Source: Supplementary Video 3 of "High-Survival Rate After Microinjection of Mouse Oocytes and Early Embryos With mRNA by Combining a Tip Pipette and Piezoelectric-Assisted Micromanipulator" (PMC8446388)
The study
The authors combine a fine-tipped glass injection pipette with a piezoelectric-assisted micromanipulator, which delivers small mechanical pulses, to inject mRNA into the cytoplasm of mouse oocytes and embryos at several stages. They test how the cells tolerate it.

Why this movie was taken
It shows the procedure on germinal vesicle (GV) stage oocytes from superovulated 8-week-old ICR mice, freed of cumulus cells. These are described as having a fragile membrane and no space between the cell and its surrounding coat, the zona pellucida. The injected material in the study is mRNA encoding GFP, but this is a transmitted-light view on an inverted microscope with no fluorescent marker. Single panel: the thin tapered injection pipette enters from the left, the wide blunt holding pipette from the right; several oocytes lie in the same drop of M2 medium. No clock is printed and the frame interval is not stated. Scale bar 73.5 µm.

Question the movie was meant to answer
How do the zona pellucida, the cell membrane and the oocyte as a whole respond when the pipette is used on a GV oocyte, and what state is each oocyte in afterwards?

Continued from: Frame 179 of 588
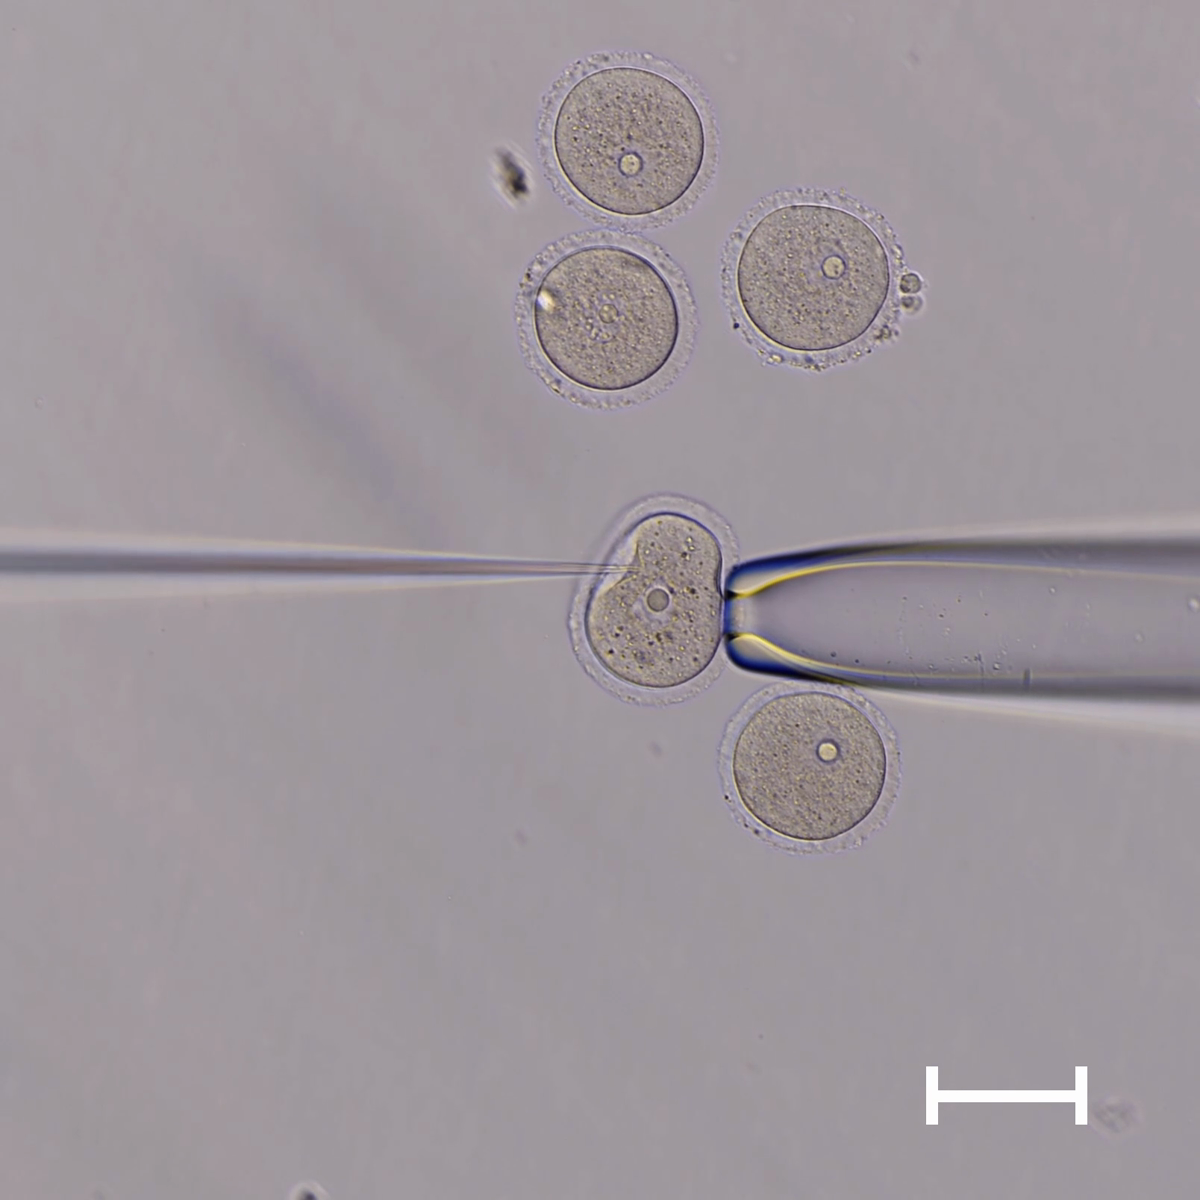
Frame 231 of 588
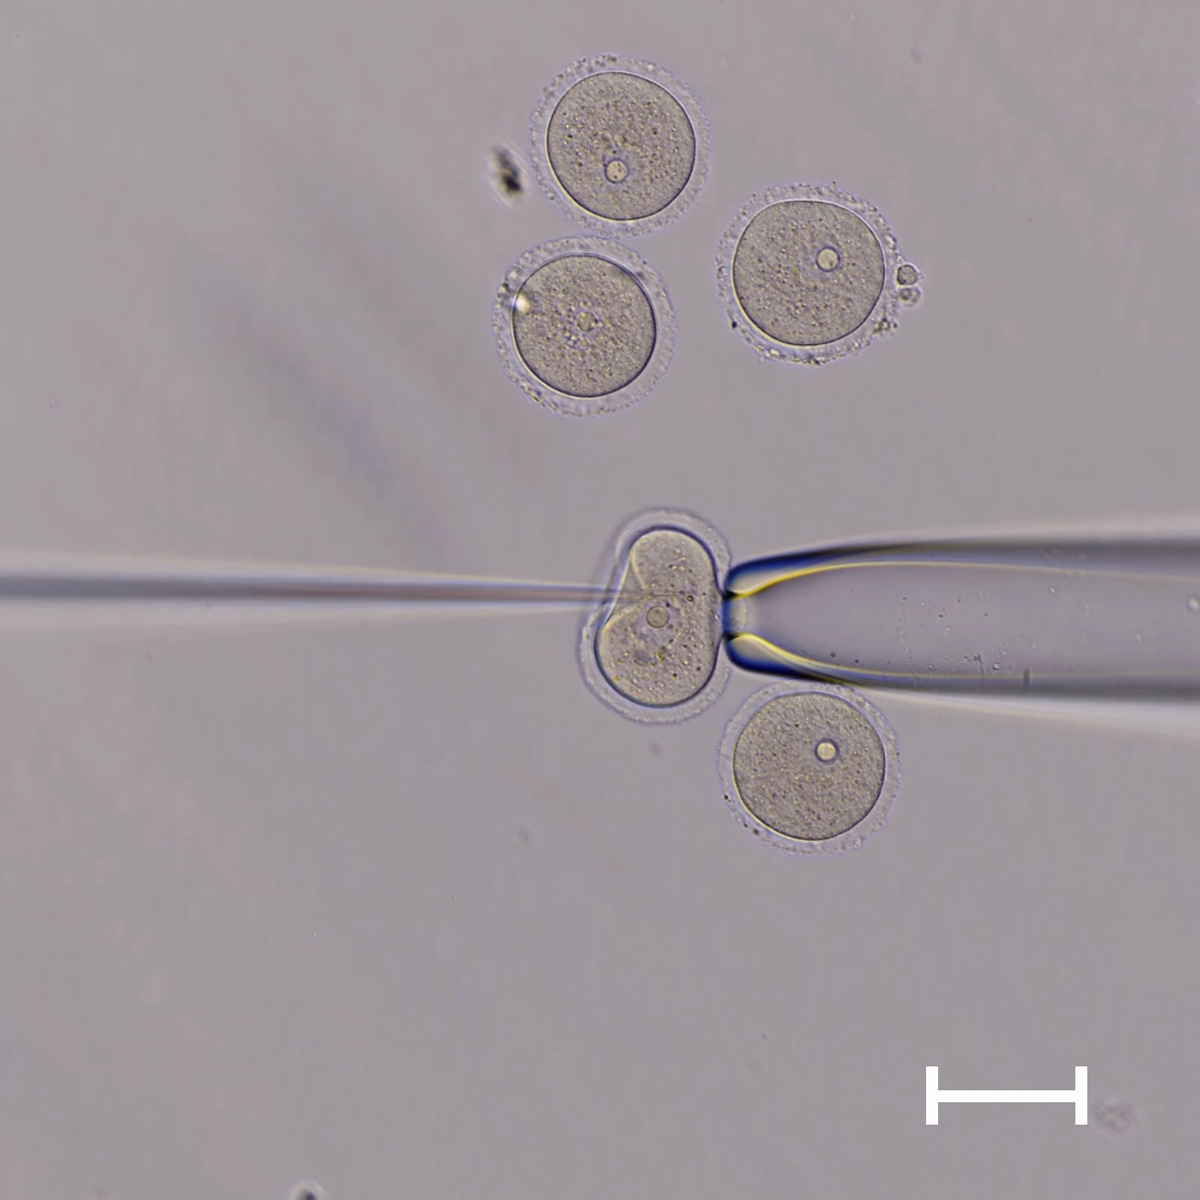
The coarse-grained oocyte's plasma membrane absorbs a long, sustained push and then probably gives way. For most of this interval the broad hollow and the gap beneath the zona persist and deepen, with the membrane always ending at the tip, so the tensed cortex neither recoils nor tears. Late and abruptly, the pipette shifts and the shape changes within about one frame. The wide hollow collapses to a narrow pair of folds around the shaft, which now runs on through the cytoplasm about 15 µm beyond them. This repeats the first oocyte's sequence, so the membrane has probably been pierced, although a thin sleeve around the tip cannot be excluded.

The zona now dents inward around the shaft, probably because the thicker part of the taper drags on a narrow hole, though renewed pressing beside the first entry is possible. The cell is squeezed to about 60 µm along the push and 84 µm across it. Its nucleolus stays compact within a clear zone and no granules spill, so the germinal vesicle probably survives, although the shaft passes close beside it. Delivery remains unproven.

The first injected oocyte is still round, about 71 µm across.

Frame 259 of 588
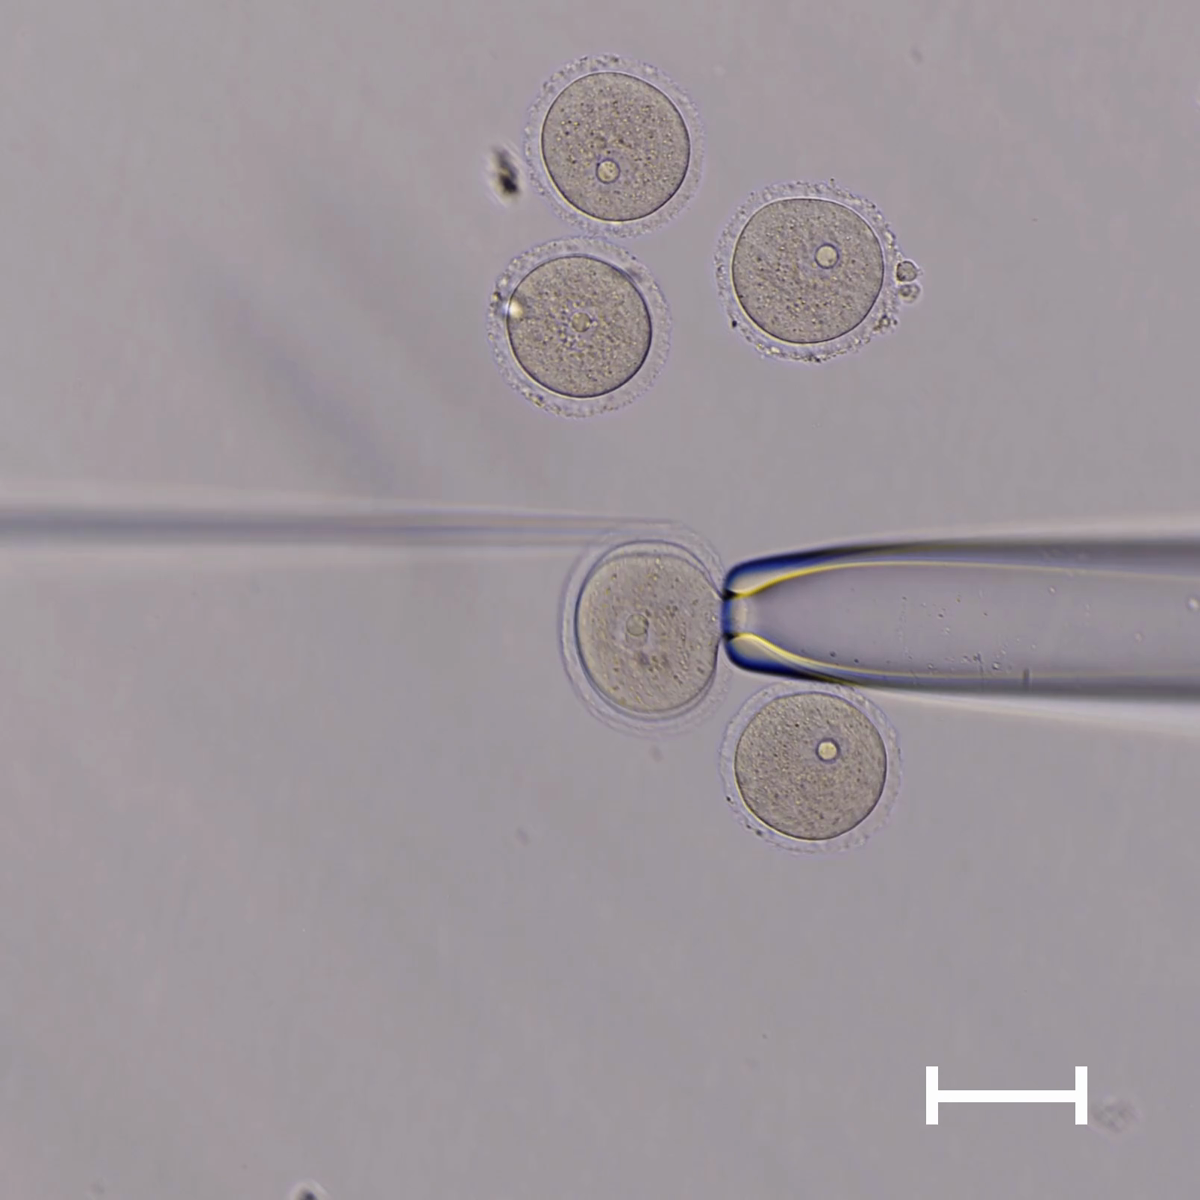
The coarse-grained oocyte's membrane slides back along the pipette while the tip is still deep inside, then the cell fills out as the tip leaves. Through the first half of the interval the folds recede toward the zona, yet the tip hardly moves and comes to lie about 25 µm beyond them. A merely indented membrane should stay with the tip, so this supports piercing. When the pipette backs out the rest of the dent fills quickly, with the tip briefly visible inside a nearly rounded cell; elastic tension and cytoplasmic pressure probably drive this.

Recovery is only partial. With the pipette clear, the cell is about 74 µm along the push and 85 across, against about 76 by 80 before. Continued suction, slow viscous relaxation or a weakened cortex could each explain this; the first oocyte came closer to its original shape.

The cell has a closed boundary, one nucleolus in a clear zone and no spilled granules, so the hole has probably resealed. At the end its texture pales and its edge doubles as the returning shaft pushes it sideways, which is motion blending rather than lysis.

The first injected oocyte remains round, about 72 µm across, with a compact nucleolus.

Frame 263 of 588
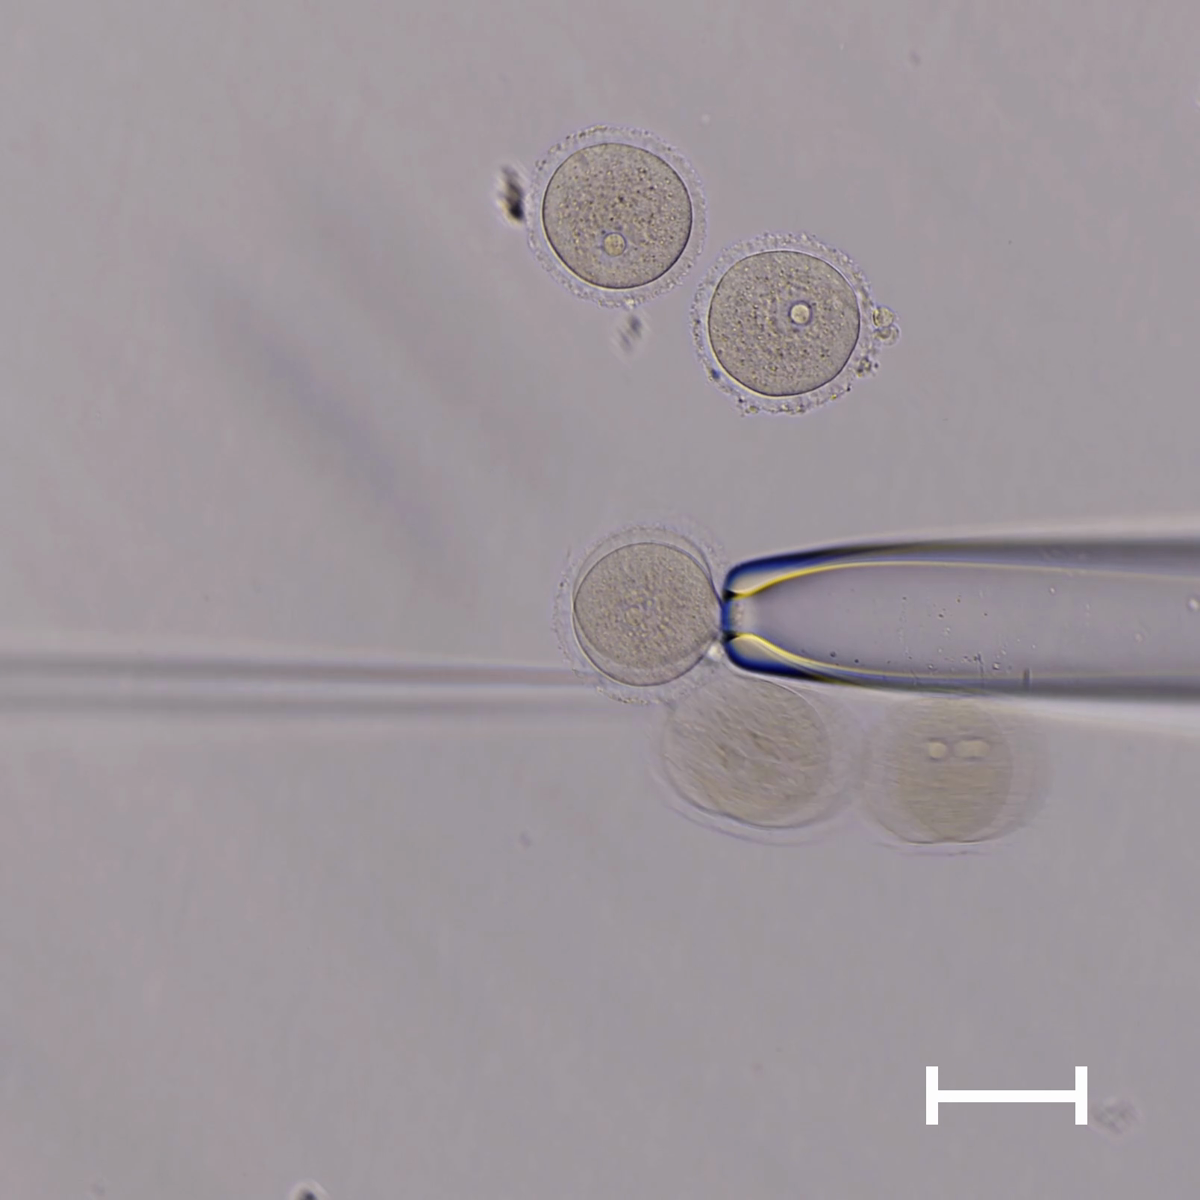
The coarse-grained oocyte withstands a second, sideways squeeze as the injection pipette sweeps it off the holder. Its near side caves in against the holder's rim, bending zona and cell into a kidney shape, with the nucleolus still compact. It then slides free and regains a rounded, oblique outline, with no visible spill of granules. A recently pressed membrane and cortex that can still deform without bursting further argue against a large open tear. Motion blending still softens its texture and edge, so incomplete shape recovery, fine damage and viability remain unresolved.

An uninjected oocyte now takes its place. It rolls about half a turn with its coat, carrying the bright surface particle round to the holder's side, and sits about 68 µm across, finely granular and not yet touched by the tip in its new position. Its central nuclear region is only faintly resolved.

The first injected oocyte is nudged along intact; its paired nucleoli are motion blending, not a nuclear change. The two other uninjected oocytes shift position but stay round.

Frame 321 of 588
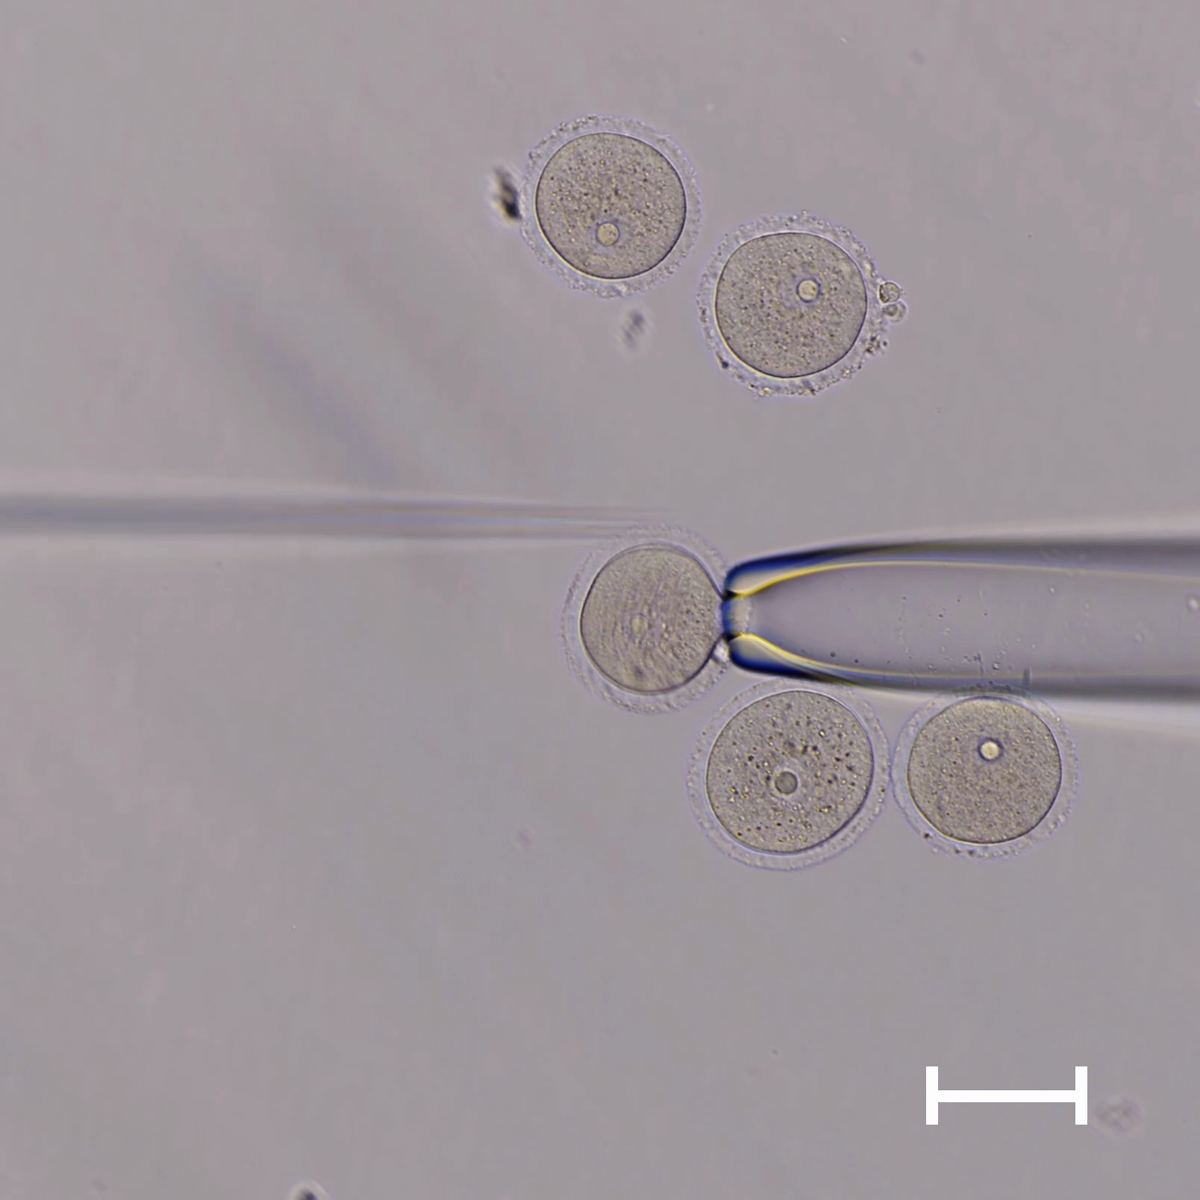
The newly held oocyte repeats the cycle, and it yields sooner than the coarse-grained cell. The tip passes the zona, which only flattens around the shaft, while membrane and cortex cave in beneath it as a funnel with the tip at its apex. After about ten frames of pushing the funnel springs back abruptly to a small notch. The tip does not retreat: it stays sharply visible in the cytoplasm while the membrane slides back to lie up to about 20 µm behind it. Simple unloading would move the tip and membrane together, so the membrane has very probably been pierced. The cell goes on rounding up with the tip inside, close to the nucleolus and its ring of vesicles.

After withdrawal the cell is round again, about 70 by 72 µm, with no leak, so early lysis is unlikely and the hole has probably resealed. At the end motion blending softens its texture and nucleolus. Delivery remains unseen.

The coarse-grained oocyte, now sharp, has regained a round 79 µm outline with a continuous membrane, clear nuclear zone and compact nucleolus. Its earlier flattening was therefore reversible, probably suction or slow viscous relaxation rather than lasting cortical failure. The first injected oocyte also remains intact.

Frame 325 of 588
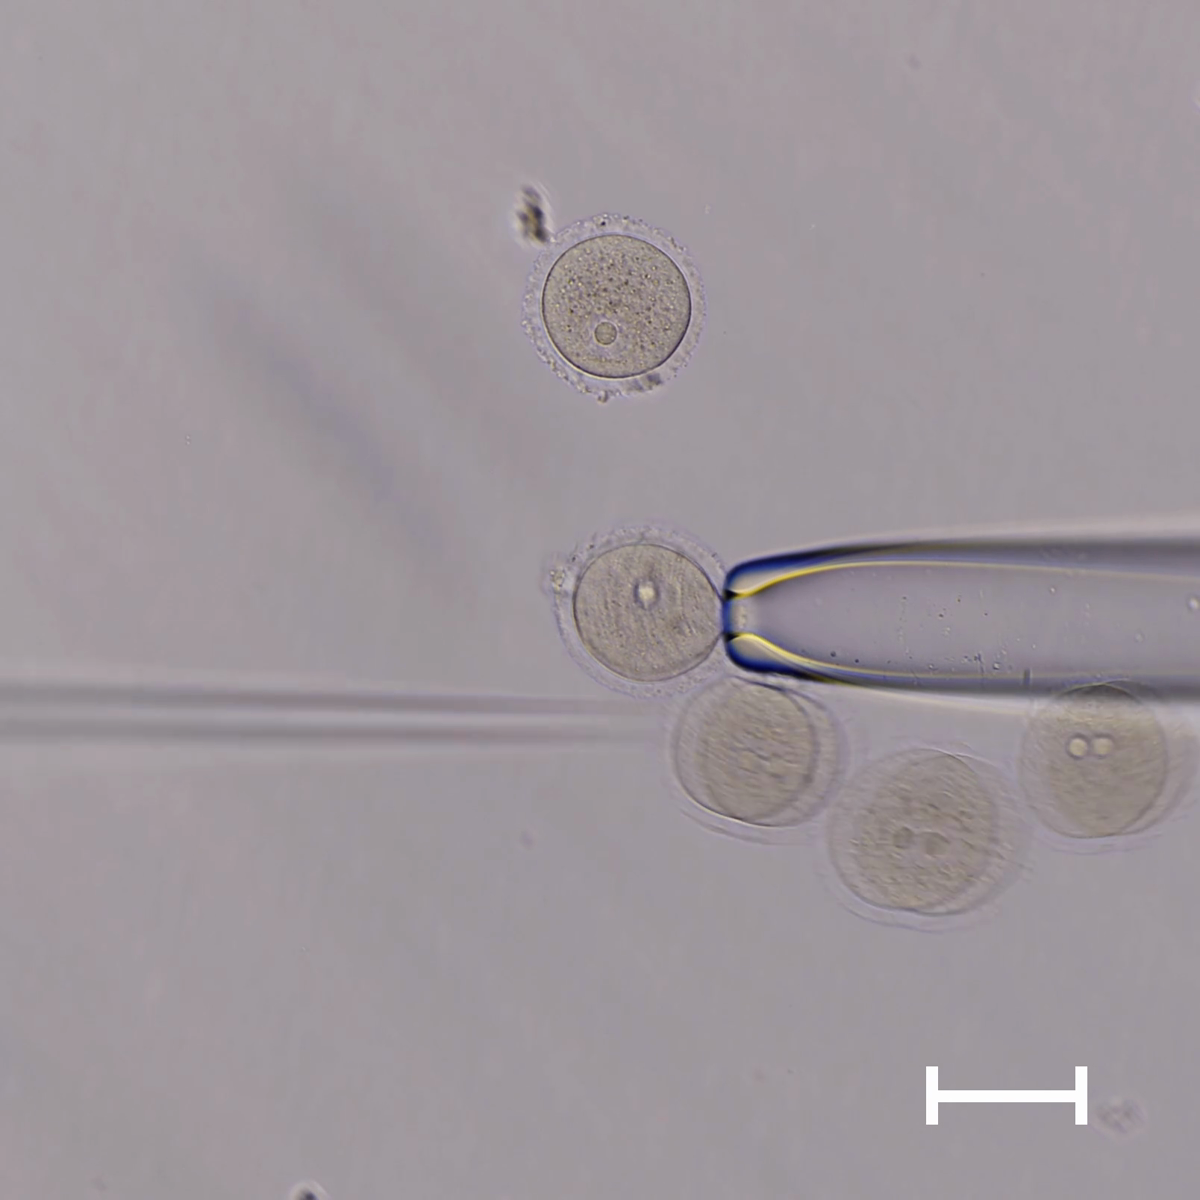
The third oocyte survives being swept off the holder so soon after injection: pushed sideways past the rim, it joins the two already treated cells as a closed, rounded body with no spilled cytoplasm. Any membrane hole must therefore be sealed or small enough to withstand handling, although motion blending hides its nucleolus and finer condition. The first and coarse-grained oocytes are jostled along without bursting, and their paired nucleoli are again blending.

A fourth, uninjected oocyte is now held. It has turned with its coat, bringing the small cell-like bodies on its zona from the far side round toward the injection side. They lie outside the zona, so they are probably leftover cumulus cells or fragments, not a polar body. Its single nucleolus persists, consistent with an intact germinal vesicle. It measures about 71 by 66 µm, slightly longer toward the holder, probably from suction, as no tip has touched it there. The last uninjected oocyte drifts closer, round and finely granular, with a clear nucleolus.

